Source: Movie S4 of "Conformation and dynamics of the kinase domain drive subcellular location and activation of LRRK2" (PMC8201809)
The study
The authors ask how the kinase domain and the N-terminal domains of LRRK2 affect where the protein sits in cells and how it is activated. They use live imaging of human HEK293T cells, kinase assays, hydrogen-deuterium exchange and simulations.

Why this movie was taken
It is one of a set following full-length wild-type or G2019S mutant LRRK2 during treatment with the kinase inhibitor MLi-2 or after its removal. This one is wild type, after MLi-2 (100 nM in the matching figure) was washed out. Cells transiently express YFP-LRRK2 (shown green), so brightness reports the amount and location of the protein, and expression differs between cells. There is no microtubule or nuclear marker. Single panel; frames are probably confocal maximum-intensity projections. 20 frames, about 11 min apart; the printed clock runs from 0 to 3 h 34 min 54 s. No scale bar. The file has no descriptive caption: genotype and treatment come from the text's movie numbering, and whether clock zero is the moment of washout is not stated.

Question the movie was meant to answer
Does the distribution of wild-type LRRK2 within cells change after the inhibitor is removed, and if so, how and over what time?

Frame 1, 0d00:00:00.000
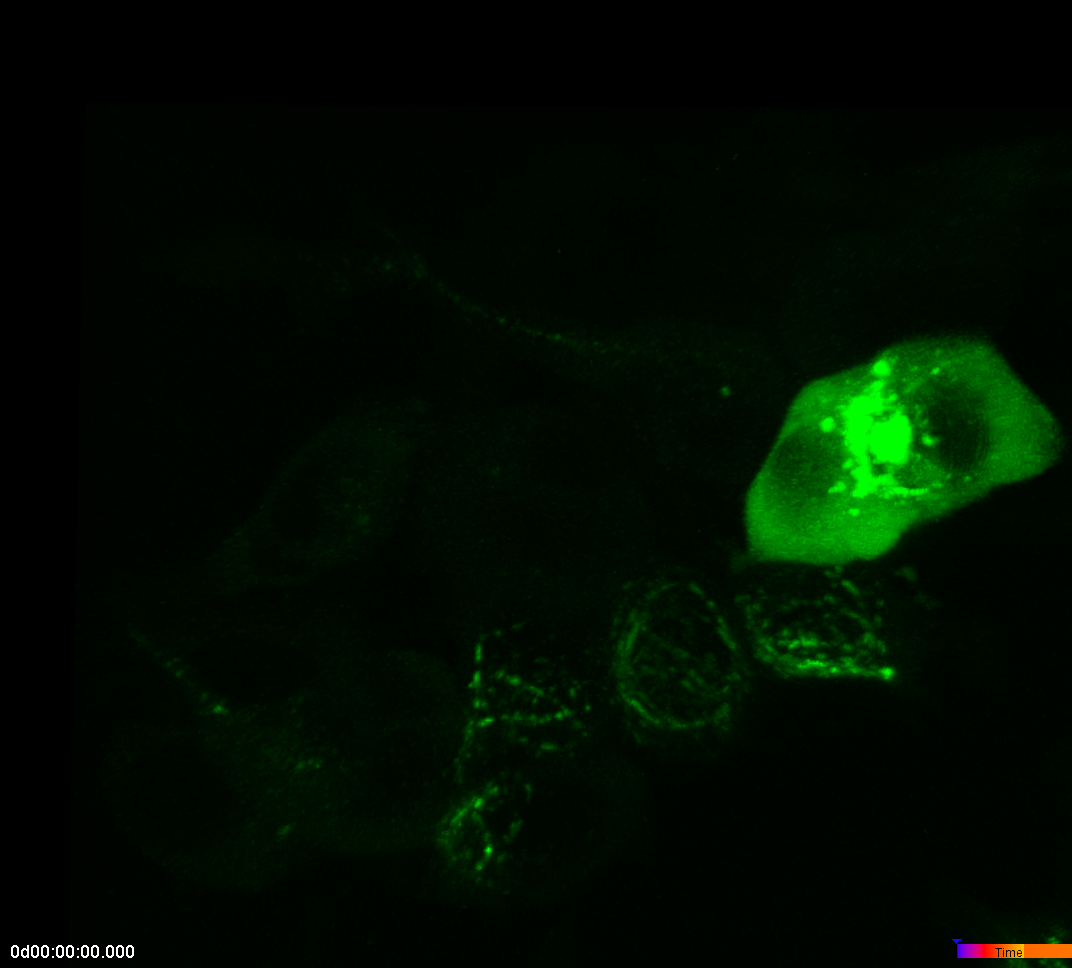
LRRK2 is a large multidomain protein that pairs a GTPase and a kinase with N-terminal scaffolding repeats. Work elsewhere shows that in resting cells it is mostly cytosolic, with the N-terminal repeats folding over the kinase, and that an active pool phosphorylates Rab GTPases on membranes. MLi-2 occupies the ATP pocket and holds the kinase in a closed, active-like shape even as it blocks catalysis (PMC12578439). In other studies this shape favours LRRK2 assembling along microtubules (PMC9758056). Because MLi-2 binds reversibly, washing it out tests whether the filaments depend on the inhibitor staying bound.

At clock zero, four neighbouring cells still hold YFP-LRRK2 in the inhibitor-type state: it lies in short, beaded filaments. In the rounded cell they form a ring with faint cytoplasm outside it, so they probably cage the nucleus. In the cell beneath the bright one they converge on a bright spot. These are probably LRRK2-decorated microtubules, though no tubulin marker confirms it. Faint diffuse protein fills the cytoplasm around them. The much brighter cell behaves differently. LRRK2 fills its cytoplasm, is reduced in two rounded regions that are probably nuclei, and piles into a large clump between them, perhaps an aggregate driven by overexpression. Fainter neighbours are mainly diffuse, but two also carry thin beaded strands, one along a slender process above the group and one in a tapering cell beyond the lower cells. If release follows washout, filaments and strands should fade more than the cytosol does.

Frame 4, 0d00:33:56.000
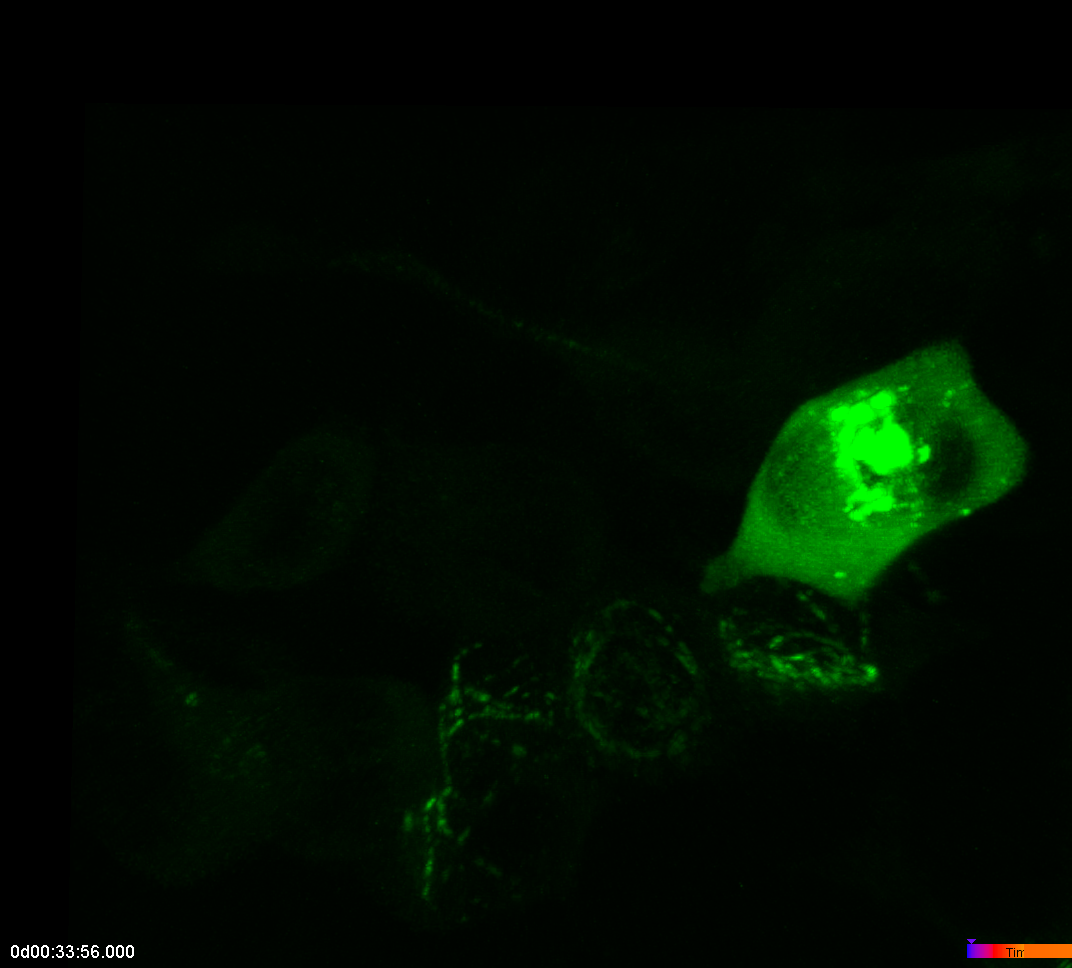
Wild-type LRRK2 still lies mainly on filaments in the group after 34 minutes, but the coating is already thinning. Filament signal in the four cells has fallen by about a quarter, most in the rounded cell at about 40%, where the ring looks fainter and more broken. The thin strands in the two faint cells have lost about 40 to 60% of their signal. Diffuse signal in these and neighbouring cells drops far less, mostly by a tenth or so, and the remaining filaments stay sharp, so bleaching or a focus shift alone is unlikely. LRRK2 is probably starting to dissociate, without a visible cytosolic rise. MLi-2 is highly potent (PMC12578439), so a slow off-rate and drug retained in cells could spread release over time. Contacts between neighbouring LRRK2 molecules may also slow it.

The filaments are not static. In the cell beneath the bright one, strands still converge on the same spot and become arranged in nested arcs, and in the lowest filament-bearing cell a looped cluster opens into a straighter line. LRRK2 is probably being carried by bending or sliding microtubules as the cells change shape, though exchange between filaments is possible. The bright cell extends toward its neighbour, while its central clump changes outline but persists.

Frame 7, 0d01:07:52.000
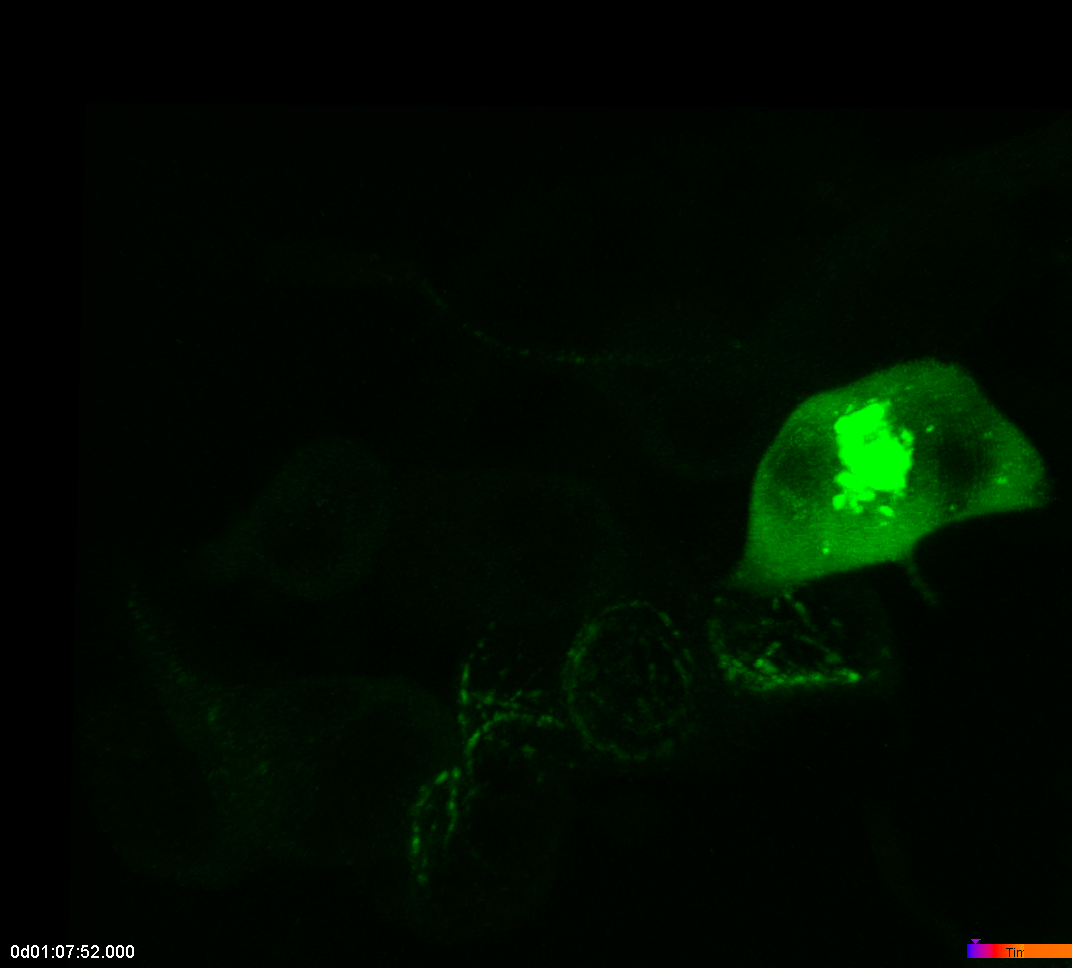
Wild-type LRRK2 is still on recognisable filaments more than an hour into the recording, but they keep losing protein: filament signal in the four cells is down by nearly 40% from clock zero. The rounded cell keeps a clear ring at about half its starting strength, so an unbroken outline does not mean full occupancy. The strands in the two faint cells have also lost at least half their signal, while diffuse signal around them falls by only about a fifth. In the cell beneath the bright one, the nested arcs open into a loop and then give way to fewer, angled strands above a dense basal band. Diffuse protein outlines that cell's far side more crisply as it rounds up. It was already faintly there at clock zero, so it cannot be read as newly freed LRRK2. The lowest cell's line becomes two curved bundles, again suggesting that LRRK2 follows moving microtubules.

The bright cell's scattered clumps gather into a more compact mass between the presumed nuclei. Dynein-driven collection near the centrosome, as in aggresomes, is one guess; saturation hides any change in amount. Its lower corner retracts, while the thin process beside it, present since early in the recording, remains.

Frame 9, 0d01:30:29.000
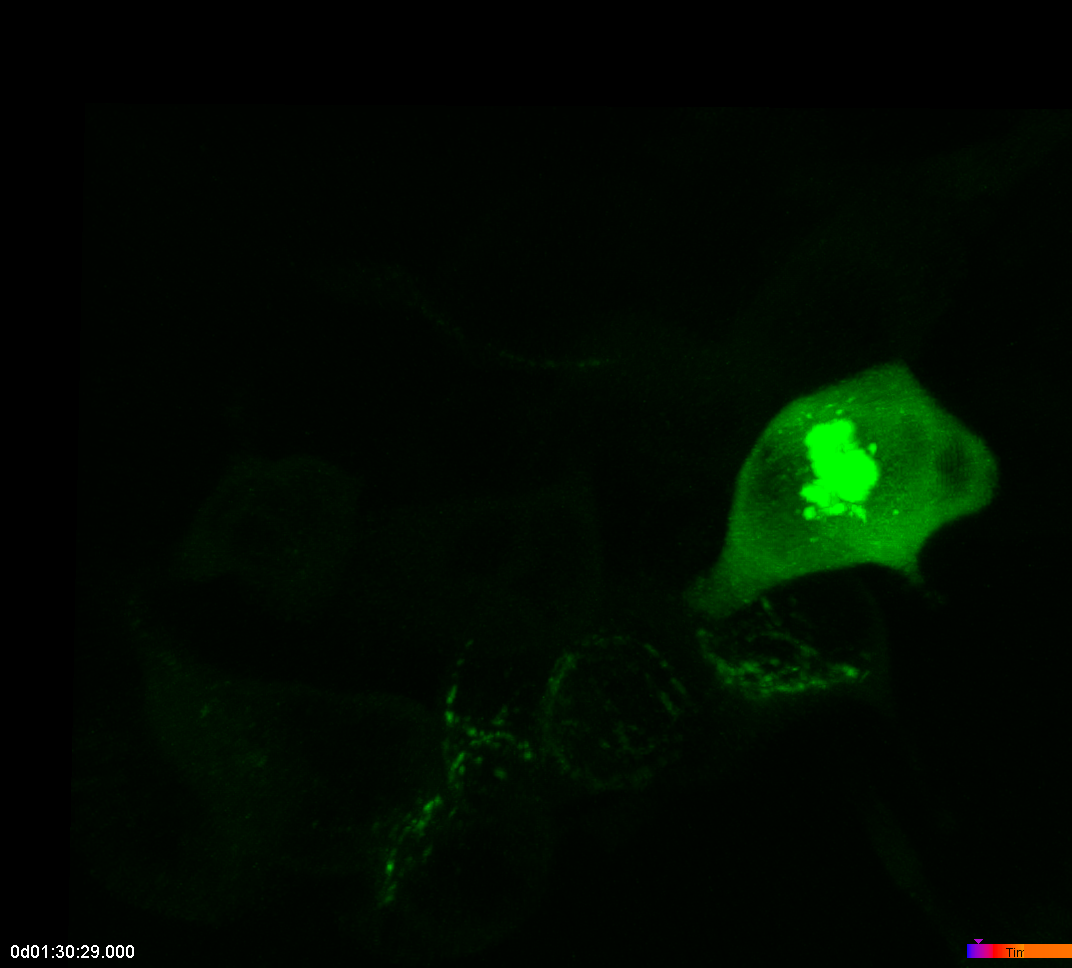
Wild-type LRRK2 still marks filaments at 90 minutes, but about half of the starting filament signal in the four cells is gone and the coating looks less continuous. In the two neighbouring cells at the lower end of the group, smooth arcs become rows of short segments and spots, and the lowest cell's paired bundles draw into one elongated beaded cluster. The rounded cell's ring also dims and breaks up, mainly along its lower side. The strands in the two faint cells are down by more than 70%. LRRK2 is probably leaving in patches as the inhibitor dissociates, although rearranging microtubules could explain some gaps. Bleaching contributes little at this stage, since the bright cell's cytoplasm has lost only about a tenth of its signal. No cytosolic rise accompanies the loss, but a small freed pool spread through the cell could go undetected.

In the cell beneath the bright one, the basal band loosens into a wider mesh. On its far side a rounded dark area, probably the nucleus, is bordered by faint diffuse LRRK2, so the filaments lie to one side of it. The bright cell draws in its far end and pushes a corner over this neighbour; its compact clump persists.

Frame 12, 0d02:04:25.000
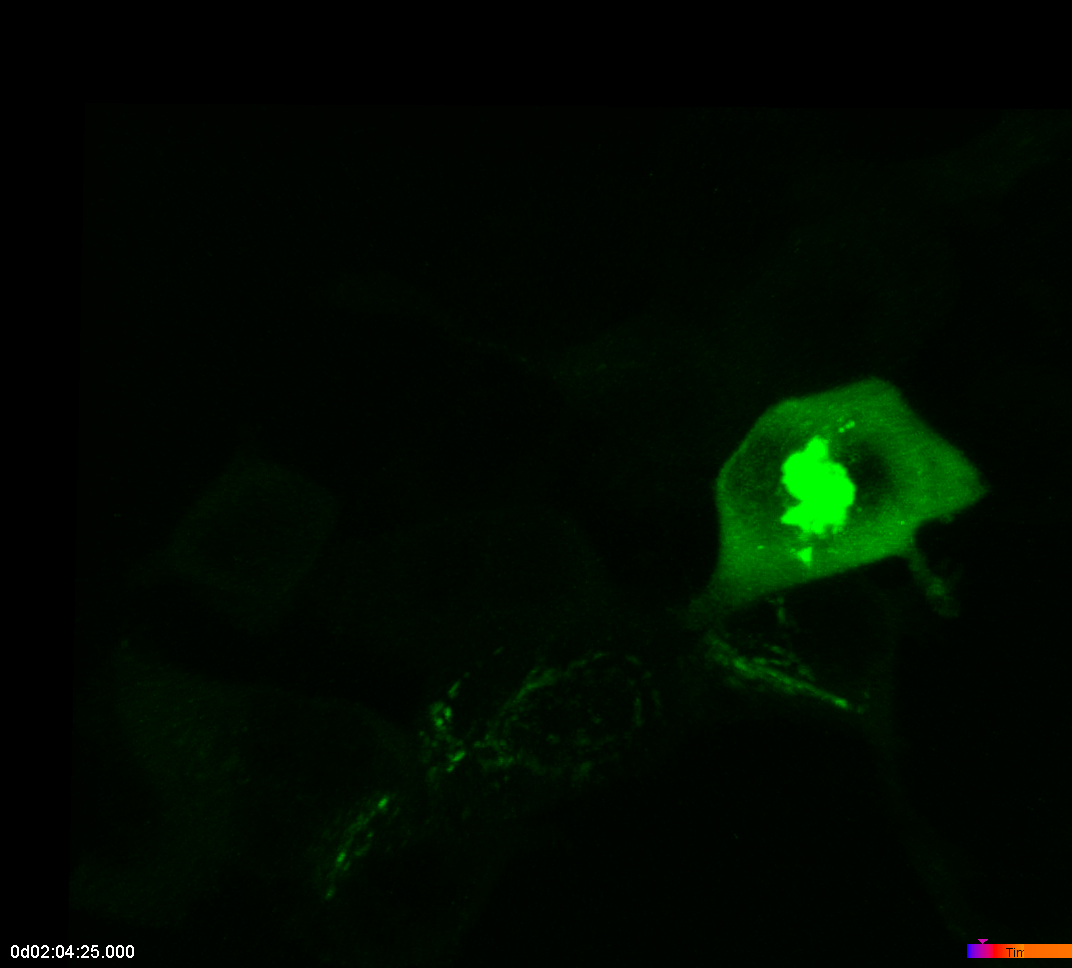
Wild-type LRRK2 keeps filaments past two hours, but rearrangement and loss now run together: filament signal in the four cells is down by more than half since clock zero. In the cell beneath the bright one, the loose basal mesh closes within about 11 minutes into a tight, nearly straight cable that then tilts, probably because microtubules bundle as the cell changes shape. The lowest cell's cluster opens again into two rows, and the rounded cell's ring stretches into an oval late in the interval as that cell apparently elongates. These recoveries of order show that some gaps at 90 minutes came from rearrangement, but the protein on the filaments does not recover overall.

The clearest loss is in the two faint cells. The beaded strand on the process above the group fades until almost nothing is left, about 6% of its starting signal, and the strand in the tapering cell falls to under a fifth, leaving mostly diffuse protein with small spots. Diffuse signal in both cell bodies is down by far less, so LRRK2 has probably dissociated there.

The bright cell's clump persists, with one fragment now separate, while its thin process lengthens and swells at the tip. The presumed second nucleus now lies beside the clump.

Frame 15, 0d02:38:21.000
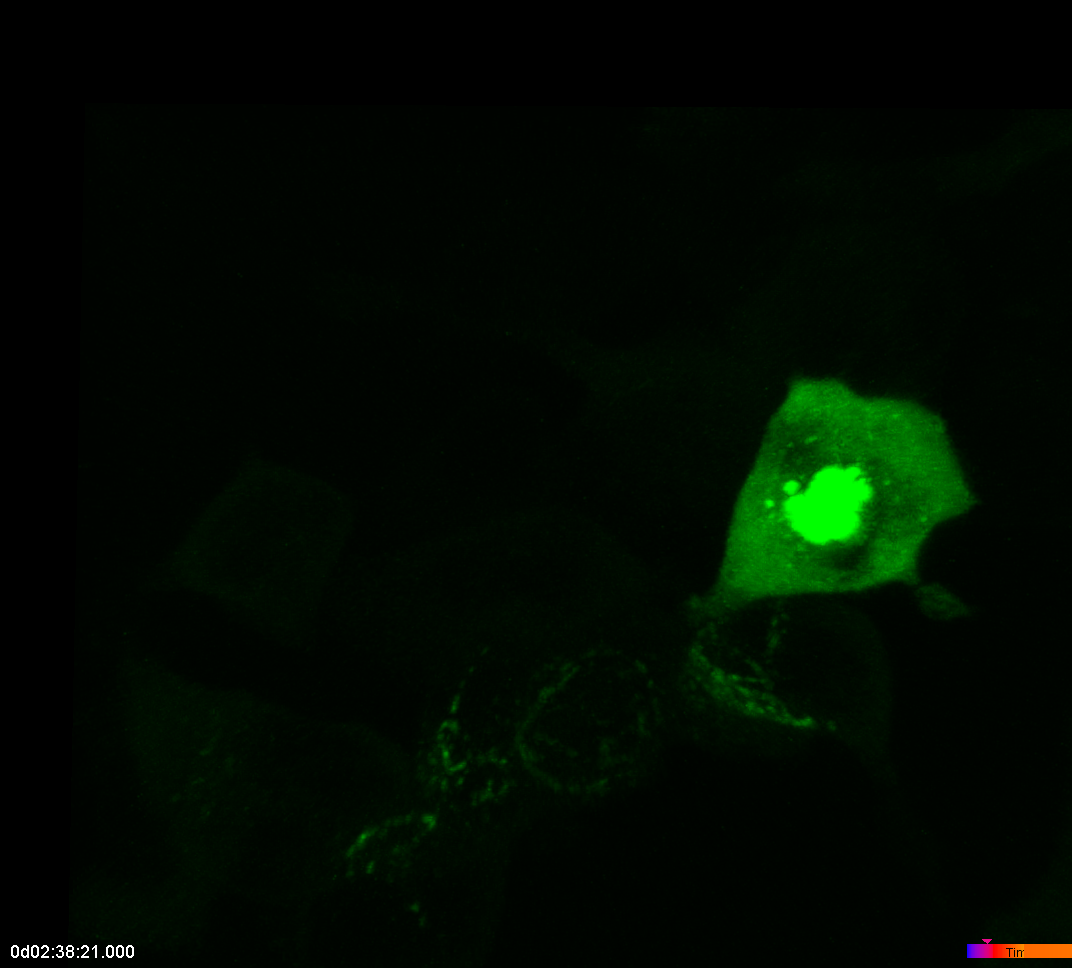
Wild-type LRRK2 stays on filaments past two and a half hours, and over this interval the net loss pauses: filament signal in the four cells barely changes, although the rounded cell's ring dims further. In the cell beneath the bright one, the cable loosens, partly re-forms, then splays into a curved band of strands. Such reversibility fits microtubules bundling and separating while still carrying LRRK2. The diffuse protein around that cell's presumed nucleus shows no lasting gain.

The oval ring becomes nearly circular again, so any elongation of that cell was temporary; faint cytoplasm still extends beyond it, as expected of a perinuclear cage. The lowest cell's two rows bend into an arch. In the faint cell above, the strand stays lost while diffuse signal in the cell body holds steady, which fits release better than bleaching or a drop in expression. A pool that small, spread through the cell, would hardly brighten the cytosol.

The bright cell's clump rounds up while small pieces sit apart from it. The dark nuclear region beside it becomes a crescent below, perhaps because the mass presses on or overlies the nucleus.

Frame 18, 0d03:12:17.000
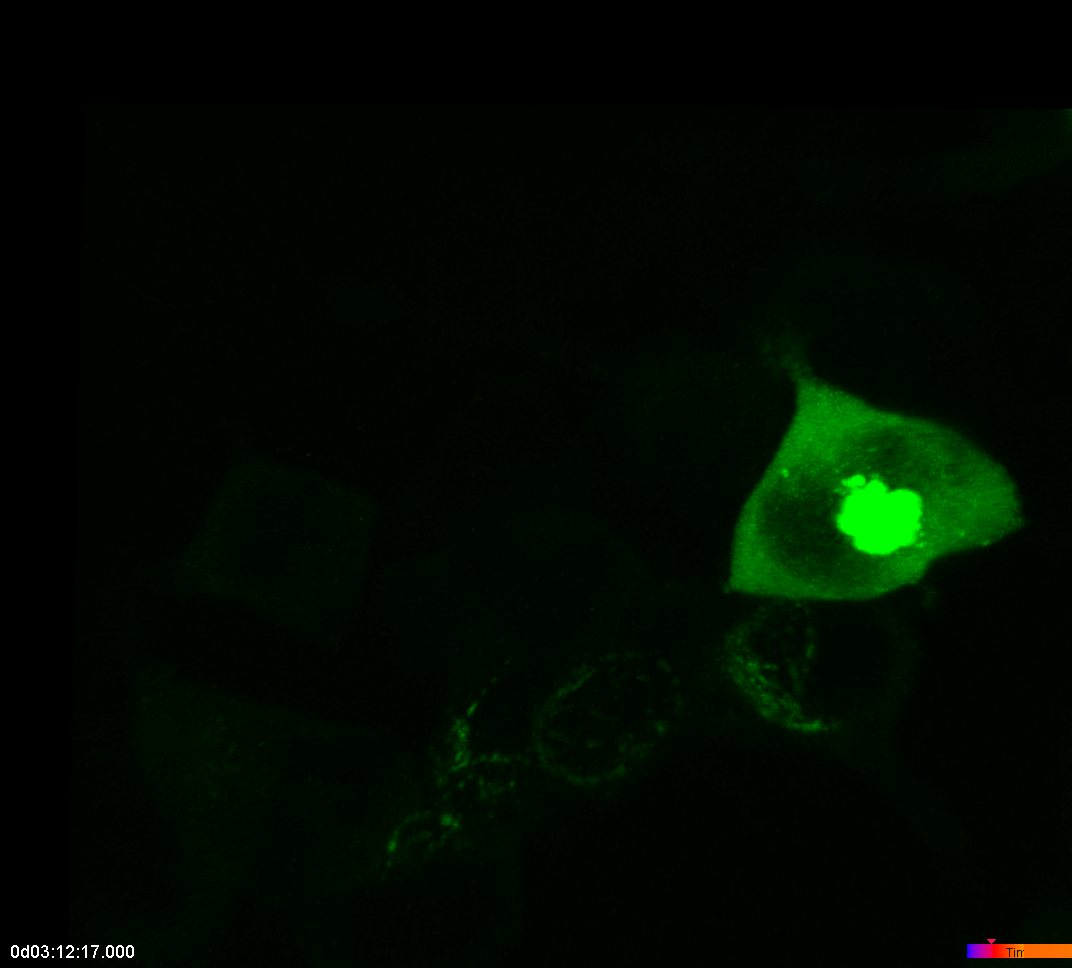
Wild-type LRRK2 is still on filaments after more than three hours, but loss resumes: filament signal in the four cells drops by about another quarter in this interval and is now about a third of its value at clock zero. Diffuse signal barely changes meanwhile and does not rise. The shift is therefore a partial clearing of filaments, not a visible refilling of the cytosol. In the cell beneath the bright one, the curved band persists while the strand crossing the cell lengthens down to meet it, enclosing a dark pocket, so moving LRRK2-coated microtubules still shape the pattern. The rounded cell keeps its ring. The lowest cell's arch tightens into a small loop and its outlying spots disappear, consistent with this renewed loss, though movement out of focus is possible.

The bright cell withdraws the corner over its neighbour and its swollen process, then extends at the opposite end and broadens to one side. A satellite piece reaches the edge of the main clump, consistent with continued gathering of aggregated LRRK2. A broad dark region, probably the nucleus, reappears beside the clump. This favours my suggestion that the clump had partly covered it.

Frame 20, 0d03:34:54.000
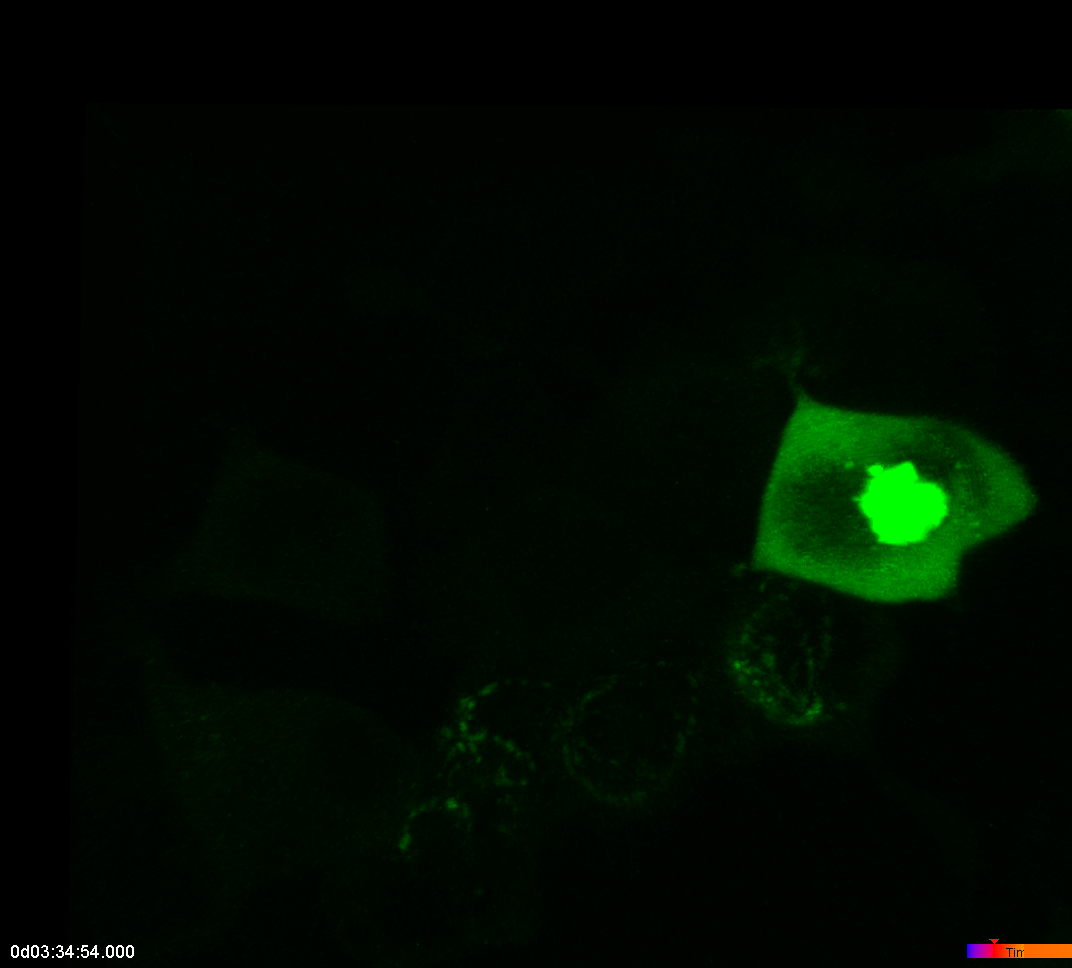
Wild-type LRRK2 ends the recording with recognisable filaments that carry about a third of their starting signal. Loss since the last note is confined to the rounded cell, whose ring dims and loses most of its inner spots; the other cells hold steady while they rearrange. In the cell beneath the bright one, the curved band breaks into shorter segments and spots gathered in a cup beside the presumed nucleus, while fine strands still cross the cell. The neighbouring lower cell gains a beaded arch and the lowest cell's loop opens. Diffuse signal in faint cells has fallen by up to about 40% over the whole recording, so bleaching or protein turnover may account for part of the dimming, but not all of it.

The filaments that remain could mean that retained MLi-2 still holds some kinases closed, or that LRRK2 assemblies partly outlast the drug; this movie cannot separate these.

The bright cell pushes out a blunt lower corner, and its clump merges with the adjoining piece. That pool, probably overexpression aggregate, shows no dissolution and says little about inhibitor-dependent binding.

